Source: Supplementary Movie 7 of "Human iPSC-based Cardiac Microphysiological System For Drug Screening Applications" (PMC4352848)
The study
The authors load cardiomyocytes made from human induced pluripotent stem cells into a microfluidic chip, where they form a small 3D tissue, and record its motion before and after adding heart drugs.

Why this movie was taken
It is the no-drug baseline recording for the verapamil test (verapamil blocks calcium and hERG channels). Single panel, transmitted light (the methods say bright field), no fluorescent marker, so only tissue motion can be read. The tissue fills the central cell chamber; media channels run along both sides, joined to the chamber by rows of 2 µm wide microchannels (the ladder-like strips). Tissues were tested at least 5 days after loading, in serum-free medium, without external stimulation. Drug-test movies were acquired at 10-20 frames per second; the exact rate of this file is not stated and no clock or scale bar is printed. Media channels are 30-40 µm wide. The exact cell line is not stated.

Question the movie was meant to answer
What movement, if any, does the tissue show before the drug, and with what timing, direction and extent across the chamber?

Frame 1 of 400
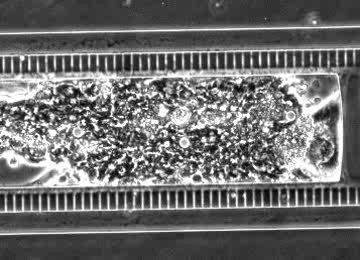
The human cardiomyocytes have packed into a dense, many-layered tissue that spans the chamber from one microchannel wall to the other through its middle. Near the closed end it thins into strands and looser cells anchored to the end wall. At the opposite end it narrows away from both side walls, leaving cell-free gaps crossed by tapered strands, a shape that suggests the tissue pulls on its attachments. The few round, halo-rimmed bodies are probably rounded or dying cells. The 2 µm microchannels let nutrients and drug diffuse in from the media channels while keeping cells out and shielding them from flow, much as a vessel wall does.

In iPSC-derived cardiomyocytes generally, some cells depolarise spontaneously, and gap junctions pass the action potential to neighbours. Calcium entering through L-type channels releases more from the sarcoplasmic reticulum, myosin pulls on actin, and the cells shorten until calcium is pumped away. hERG potassium current helps repolarise them. Verapamil blocks both L-type and hERG channels, so this unpaced, drug-free recording sets the reference for beat rate and motion.

One frame cannot show whether the tissue is resting or contracted, nor whether its cells are electrically coupled; displacement in later frames must test that.

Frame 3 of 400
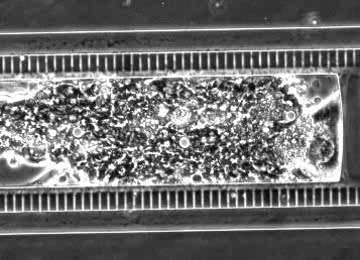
The tissue holds still over these two frame steps, most likely because its cardiomyocytes are between beats, with cytosolic calcium low and few myosin heads pulling on actin. The rounded cells within the tissue, the strands at its narrowed end and those anchored to the end wall all keep their positions relative to the fixed microchannels. The slight change in fine texture has no consistent direction and looks like compression rather than cell shortening.

If the file keeps the 10-20 frames per second used for drug tests, this covers only about 0.1-0.2 s. Spontaneously beating iPSC-derived cardiomyocytes commonly rest for longer than that between beats, so the stillness does not argue against a working pacemaker. A brief hold near peak shortening is less likely but not excluded, and the tapered strands could carry steady resting tension without any beat. This position can serve as a provisional reference for later displacement.

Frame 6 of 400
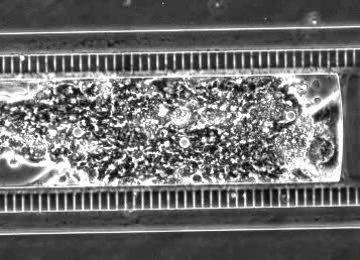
The tissue stays in diastole through frame 5, then probably begins to leave it at frame 6, with calcium starting to rise and the first myosin heads pulling on actin. Up to frame 5 the embedded rounded cells, the tapered strands and the cells near the end wall all hold their positions against the fixed microchannels. At frame 6 the fine texture of the tissue changes about twice as much as in the preceding steps, in the narrowed end and the middle alike, while the rounded cell near the closed end keeps nearly all of its crisp halo.

The change is small and no outline has clearly moved, so one frame cannot settle whether this is early shortening or compression. The rest before it spans four frame steps, about 0.2-0.4 s if the file runs at 10-20 frames per second. In iPSC-derived cardiomyocytes generally, peak shortening is brief, so this quiet stretch fits the interval between beats better than a hold at peak contraction. Pacemaker cells may have been depolarising slowly toward threshold meanwhile, but that would not move the tissue and cannot be seen here.

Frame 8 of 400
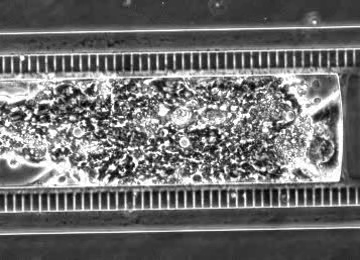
The tissue has begun its first visible beat, with cardiomyocytes shortening and pulling on their neighbours and anchors. Most of the change comes in the single step to frame 7 and it is complete by frame 8. The rounded cell near the closed end loses its crisp halo and is drawn about 1-2 µm inward, away from the end wall, while the texture of the narrowed end and the middle rearranges. The microchannels stay equally sharp and do not move, which argues against a whole-field focus shift or a shift of the chip.

Elsewhere the displacement is mostly under 1 µm, taking the media channels as 30-40 µm wide. Cells in the narrowed end are pulled toward the middle and those near the closed end are pulled the opposite way, so the tissue draws in along the chamber, with local pulls across it as well. Calcium has presumably already risen and engaged myosin.

Shortening cells keep nearly constant volume and must also thicken, which could add the change in halo by moving neighbours out of focus. Some texture change may still be compression, so a return to the earlier appearance is needed to confirm the beat. No starting site or spread direction can be read at this frame spacing.

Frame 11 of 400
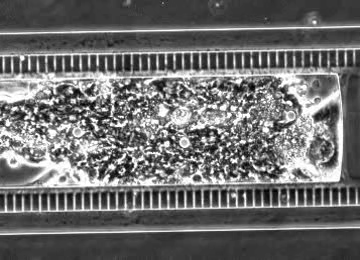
The tissue is relaxing from its first visible beat, its cardiomyocytes lengthening again as calcium is pumped back into the sarcoplasmic reticulum or out of the cell and myosin lets go of actin. The rounded cell near the closed end stays displaced and faint through frame 9, then moves back and regains its bright halo at frames 10-11. Cells in the narrowed end also return between frames 9 and 10, by about two thirds of their excursion, then settle over the next frame or two, so relaxation has a fast phase and a short tail.

That return supports the earlier reading of a beat. The tissue was contracted from frame 7 to 9, roughly 0.15-0.3 s at 10-20 frames per second, plausible for an iPSC-derived cardiomyocyte twitch. The cells come back to the places they held before, as expected if the anchored tissue recoils elastically. Motion through depth may contribute to the halo change, but it is not needed to explain the displacement along the chamber. A repeat of the cycle would be stronger proof.

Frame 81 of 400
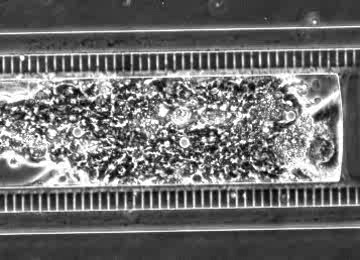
The tissue beats repeatedly and regularly over these 70 frames, so its cardiomyocytes are cycling calcium and shortening without pacing. Seven twitches follow the first one, starting near frames 16, 26, 36, 46, 56, 66 and 75. Each repeats the same small displacement at both ends while the microchannels stay fixed, which makes compression an unlikely cause. The spacing is 9-10 frames, about 60-120 beats per minute at 10-20 frames per second, a steady rhythm as expected if one pacemaker region drives the whole tissue.

The last of these beats shows the cycle clearly: cells above the embedded rounded cell in the narrowed end are at rest at 74, rearranged from 75 to 78, and back near rest by 79-81. Contraction takes about one frame step, while relaxation takes a couple of steps with a tail.

Between beats the embedded rounded cells, the tapered strands bordering the cell-free gaps and the cells anchored to the end wall return to where they were. The attachments have probably held, and the displaced tissue recoils elastically as its cardiomyocytes relax. Spread direction is not resolved at this frame spacing.

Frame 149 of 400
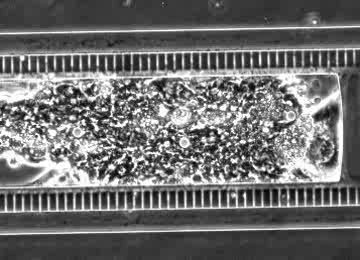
The tissue keeps beating in the same steady way, so its cardiomyocytes still cycle calcium and shorten without pacing. Seven more twitches start near frames 85, 94, 104, 114, 124, 133 and 143, 9-10 frames apart, or about 60-120 per minute at 10-20 frames per second. Such even spacing suggests that one dominant pacemaker region sets the rhythm, although its position cannot be seen.

The last of these beats is typical. Cells in the narrowed end stay quiet to frame 142, are about halfway through their excursion at 143, reach full contraction at 144-145, and are most of the way back by 147. The rearrangement is clear along the upper part of that end and in the grainy cells beside the lower gap. It takes the same form in every beat, as expected of the same cells pulling through the same attachments.

The rounded cell there and the strands bordering the gaps shift by less than about 1 µm, so cells shorten against firm anchors. Neither an origin nor a spread direction is resolved. The main attachments and outline match frame 81.

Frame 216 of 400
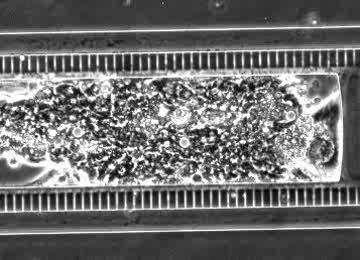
The tissue is beating in the same way as before, its cardiomyocytes cycling calcium and shortening from a stable resting state. Seven twitches start near frames 153, 163, 173, 182, 191, 200 and 210, again 9-10 frames apart. In the last one, cells in the narrowed end hold still from frame 206 to 209. Their texture then rearranges within one frame step at 210, above the embedded rounded cell and beside the lower gap, stays altered through 212, mostly recovers at 213 and is at rest again by 216. A quick onset and slower recovery fits calcium release outpacing its reuptake.

Each twitch has nearly the same size and form, and the microchannels do not move with it, so this is a stereotyped contraction and not random compression. The rounded cell and gap strands shift by less than about 1 µm, so the anchored tissue shortens only slightly.

The main attachments match frame 149. Cells lying along the side wall beside the upper gap, and further along that wall toward the closed end, no longer return exactly to their first resting places, so a slow local creep is superimposed on the beating. Origin and spread of the beat remain unresolved.

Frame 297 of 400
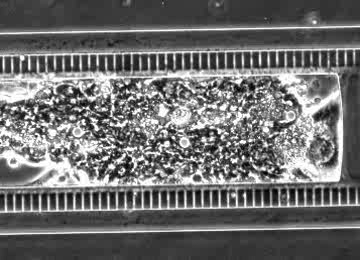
The tissue has just finished another spontaneous twitch, after a stretch in which its rhythm became less even. Seven beats start near frames 219, 229, 238, 248-249, 262, 275 and 284, so the 9-10 frame spacing gives way to intervals of about 10-11, 13, 13 and 9 frames. During the long pauses the whole tissue is quiet, so beats are not simply failing to reach one end. The pacemaker cells themselves probably fire less regularly, or their impulse sometimes leaves its site late.

The last beat is near its peak at 286 and still strong at 287. Most of it reverses by 288 and the resting pattern is back by 289, as calcium is cleared and the cardiomyocytes lengthen. The cells then stay quiet through 297, so at least 13 frames have passed since that beat began without another, which implies a momentary rate of no more than about 45-90 per minute at 10-20 frames per second.

The contractions themselves keep the same size and duration, so the variation lies in timing and not in shortening. The gap strands and main attachments hold, while cells along the side wall beside the upper gap, and further along toward the closed end, continue to creep slowly.

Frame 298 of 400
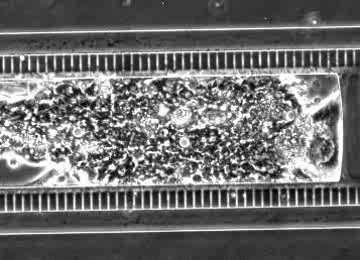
The tissue has started another spontaneous twitch, with calcium rising and its cardiomyocytes shortening after about nine frames of rest. In this single step the rounded cell near the closed end loses its bright halo and is drawn inward, as at frame 7, while cell texture rearranges across the middle and the narrowed end and the microchannels stay unchanged.

The previous beat began at 284, so this interval is 14 frames, about 43-86 beats per minute at 10-20 frames per second. It is one of the longer pauses, although the contraction that follows it is of ordinary size and speed.

Both ends change within one step, as expected if gap junctions carry the action potential through the tissue: in iPSC-derived cardiomyocytes generally, it would probably cross such a small chamber faster than a frame step. Passive pulling could add to this, and spread direction remains unresolved. The embedded rounded cells and gap strands shift only slightly, while both ends of the tissue are pulled toward its middle.

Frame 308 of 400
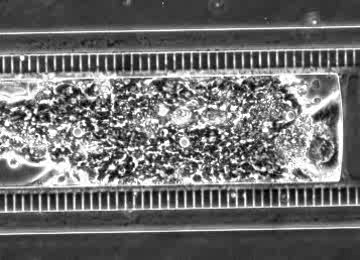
The tissue completes the beat that began at 298, rests, then starts another, as its cardiomyocytes clear calcium and are activated again without pacing. Cells above the embedded rounded cell in the narrowed end are still fully displaced at 300, about halfway back at 301, and settled by 303, then stay quiet through 306. A slight change at 307 is followed by nearly full contraction at 308, in the same pattern as at 298, while the microchannels stay unchanged.

This cycle therefore takes about 10 frames, or 60-120 beats per minute at 10-20 frames per second, after an interval of 14 frames. The pacemaker rhythm is varying by several frames from one beat to the next, while each contraction keeps its form.

The rounded cell near the closed end still has its halo at 307 and has lost it at 308, to about the same degree as at 298. Both ends again take part within one frame step, so no spread direction can be read. Embedded cells and gap strands shift by less than about 1 µm.

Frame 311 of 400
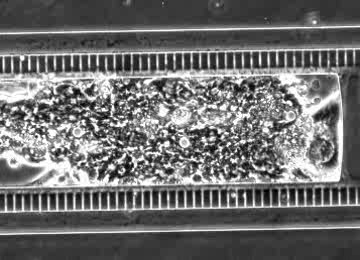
The tissue reaches full contraction and then relaxes from the beat that began at 307-308, its cardiomyocytes lengthening as calcium is cleared and myosin releases actin. Cells above the embedded rounded cell in the narrowed end keep their displaced pattern through 310. Most of it then reverses in the single step to 311, leaving about a third of the excursion to recover. The rounded cell near the closed end also stays displaced through 310 and has its clear, bright halo back at 311, slightly more completely than the narrowed end. Both ends recover within the same frame step, as coupled cells would, though passive recoil could contribute.

The tissue is contracted for about three frames, or 0.15-0.3 s at 10-20 frames per second, close to earlier twitches. More than half of each cycle is therefore spent at rest, when the pacemaker cells can drift back to threshold. The embedded rounded cell and gap strands return over less than about 1 µm. Neither the origin of the beat nor its spread direction can be read.

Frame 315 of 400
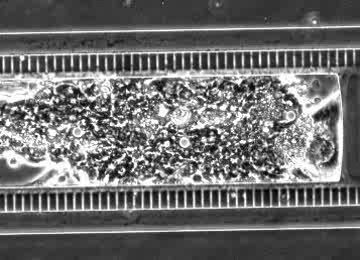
The tissue finishes relaxing and then stays at rest, its cardiomyocytes probably in diastole with calcium low and little myosin engaged. The remainder of the contraction seen at 311 fades over the next frame or two, a short tail that fits the slow last part of calcium clearance. By 313 the cells above the embedded rounded cell in the narrowed end and the grainy cells beside the lower gap are back in their resting pattern, and they keep it through 315. The rounded cell near the closed end also keeps its halo, so neither end shows a new twitch.

The beat that began at 307-308 is therefore followed by at least 7 frames without another onset. That is still inside the 9-14 frame range of earlier intervals, so it does not yet show whether this will be a short cycle or a long one. Pacemaker cells may be drifting toward threshold, which motion cannot reveal. The gap strands and end-wall attachments hold their places.

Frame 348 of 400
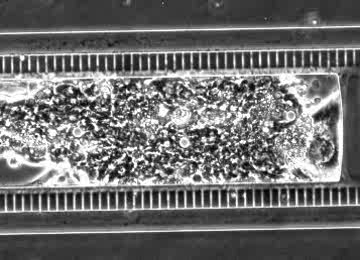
The tissue goes through three more spontaneous twitches and returns to diastole, its cardiomyocytes still cycling calcium. After 315 it stays at rest through 320, then beats from 321-322, from 331 and from 341. The first interval, counted from the beat at 307-308, is about 14 frames, and the next two are 9-10 frames, so a long pause is followed by a return to the faster, earlier spacing of about 60-130 per minute at 10-20 frames per second. The whole tissue is silent during the pause, so the delay probably arises where the beat is triggered.

In the last of these beats, cells above the embedded rounded cell in the narrowed end are quiet at 340, rearranged at 341, fully contracted at 342-343, about halfway back at 344 and nearly at rest from 345 to 348. The one-step onset and more gradual recovery match earlier beats, which again fits calcium rising faster than it is cleared.

The gap strands, end-wall attachments and haloed cell near the closed end match 315, so the tissue keeps its anchorage. Cells along the side wall beside the upper gap, and further along toward the closed end, go on creeping slowly.

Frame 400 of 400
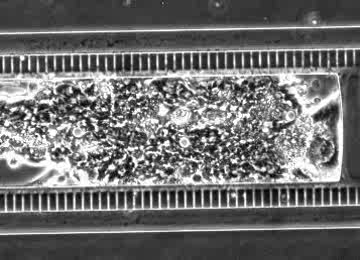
The tissue is starting another spontaneous twitch as the recording ends, so its cardiomyocytes are still cycling calcium without pacing. Since 348 it has beaten from about 350, 360, 370, 380 and 390, and it begins again at 400. The intervals are a steady 10-11 frames, or about 55-120 beats per minute at 10-20 frames per second, so the uneven pauses seen earlier have not continued. The beat starting at 390 is partway up at that frame, full at 391-392 and over by about 395. At 400 the rounded cell near the closed end has again begun to lose its halo and the narrowed end is more than halfway contracted, while the microchannels stay unchanged. Relaxation of this last beat is not recorded.

The gap strands and end-wall attachments match 348. The baseline for verapamil is therefore a repeated, brief twitch of the whole visible tissue, with displacements mostly under 1 µm that draw both ends toward the middle. Its origin and spread remain unresolved. In stem-cell-derived cardiomyocytes, block of L-type channels by nifedipine reduces contraction amplitude and duration (PMC5805275), so both the timing and the size of these twitches are useful reference values.

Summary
The human cardiomyocytes work as a spontaneously beating tissue, anchored to the chamber walls and fed through the microchannels. In cardiomyocytes generally, calcium release drives myosin to shorten the cells, and calcium clearance lets them relax; only motion is visible here. The tissue is at rest in frames 1-5, first contracts at 7-9, and completes 39 twitches, with a fortieth starting at frame 400. They come every 9-10 frames until about frame 238, then at uneven intervals of 9-14 frames until about 322, then every 9-11 frames to the end.

Each twitch rises within about one or two frame steps, stays near its peak for two or three, and relaxes over two with a short tail, so the tissue is contracted for about 3.5 frames. Size and form hardly change from beat to beat. At 10-20 frames per second, a ten-frame cycle means 60-120 beats per minute. The main attachments hold, but cells along one side wall creep slowly throughout.

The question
The movie answers most of this. The drug-free tissue shows repeated, brief, unpaced twitches across its whole visible length. Their timing is clear in frames but not in seconds. The paper reports spontaneous rates of 55-80 per minute for such tissues, which would correspond to about 9-13 frames per second here, near the low end of the stated range.

Displacement is small but reproducible: mostly under 1 µm, up to about 2 µm, taking the media channels as 30-40 µm wide, while the microchannels stay still. Cells in the narrowed end move toward the middle, and those near the closed end, including the haloed cell, move the opposite way, so the tissue draws in along the chamber. Local pulls across the chamber also occur, in different directions in different places. All regions contract within a fraction of one frame step, so origin and spread cannot be read. Motion within the image plane explains about half of the change in a beat; the rest could be motion through depth, focus or compression, which the movie does not separate.

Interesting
First, the rhythm is uneven between about frames 238 and 322, with intervals near 13, 13, 9, 14, 10 and 14 frames, and then steadies again. The whole tissue is silent in the long pauses and contraction length is unchanged, so pacemaker firing, or exit of the impulse from its site, probably varied. Lost frames would shorten intervals, not lengthen them, and no frame is repeated. Confidence that the intervals vary is high, but the cause is open. Timestamped calcium or voltage imaging would test it.

Second, cells along the side wall opposite the lower gap shift gradually from the start of the recording, by about 1-2 µm where the tissue edge meets that wall near the closed end, while the chip stays fixed. Further along, the same drift builds into a conspicuous bright, grainy patch after about frame 270. Cells may be creeping, rounding or losing grip there, or the tissue may be settling in depth. The change is certain, its cause is not. Longer recording with membrane, viability and adhesion markers would separate these.

Third, the paper's movie of what looks like the same tissue after verapamil shows beats about 19 frames apart, with displacement that is no smaller. If both movies share a frame rate, the rate roughly halves without an obvious loss of motion at that dose, so the baseline timing, more than its amplitude, is what the comparison rests on. Confidence is moderate, since neither file states its frame rate. Matched, timestamped recordings with force readout would test it.

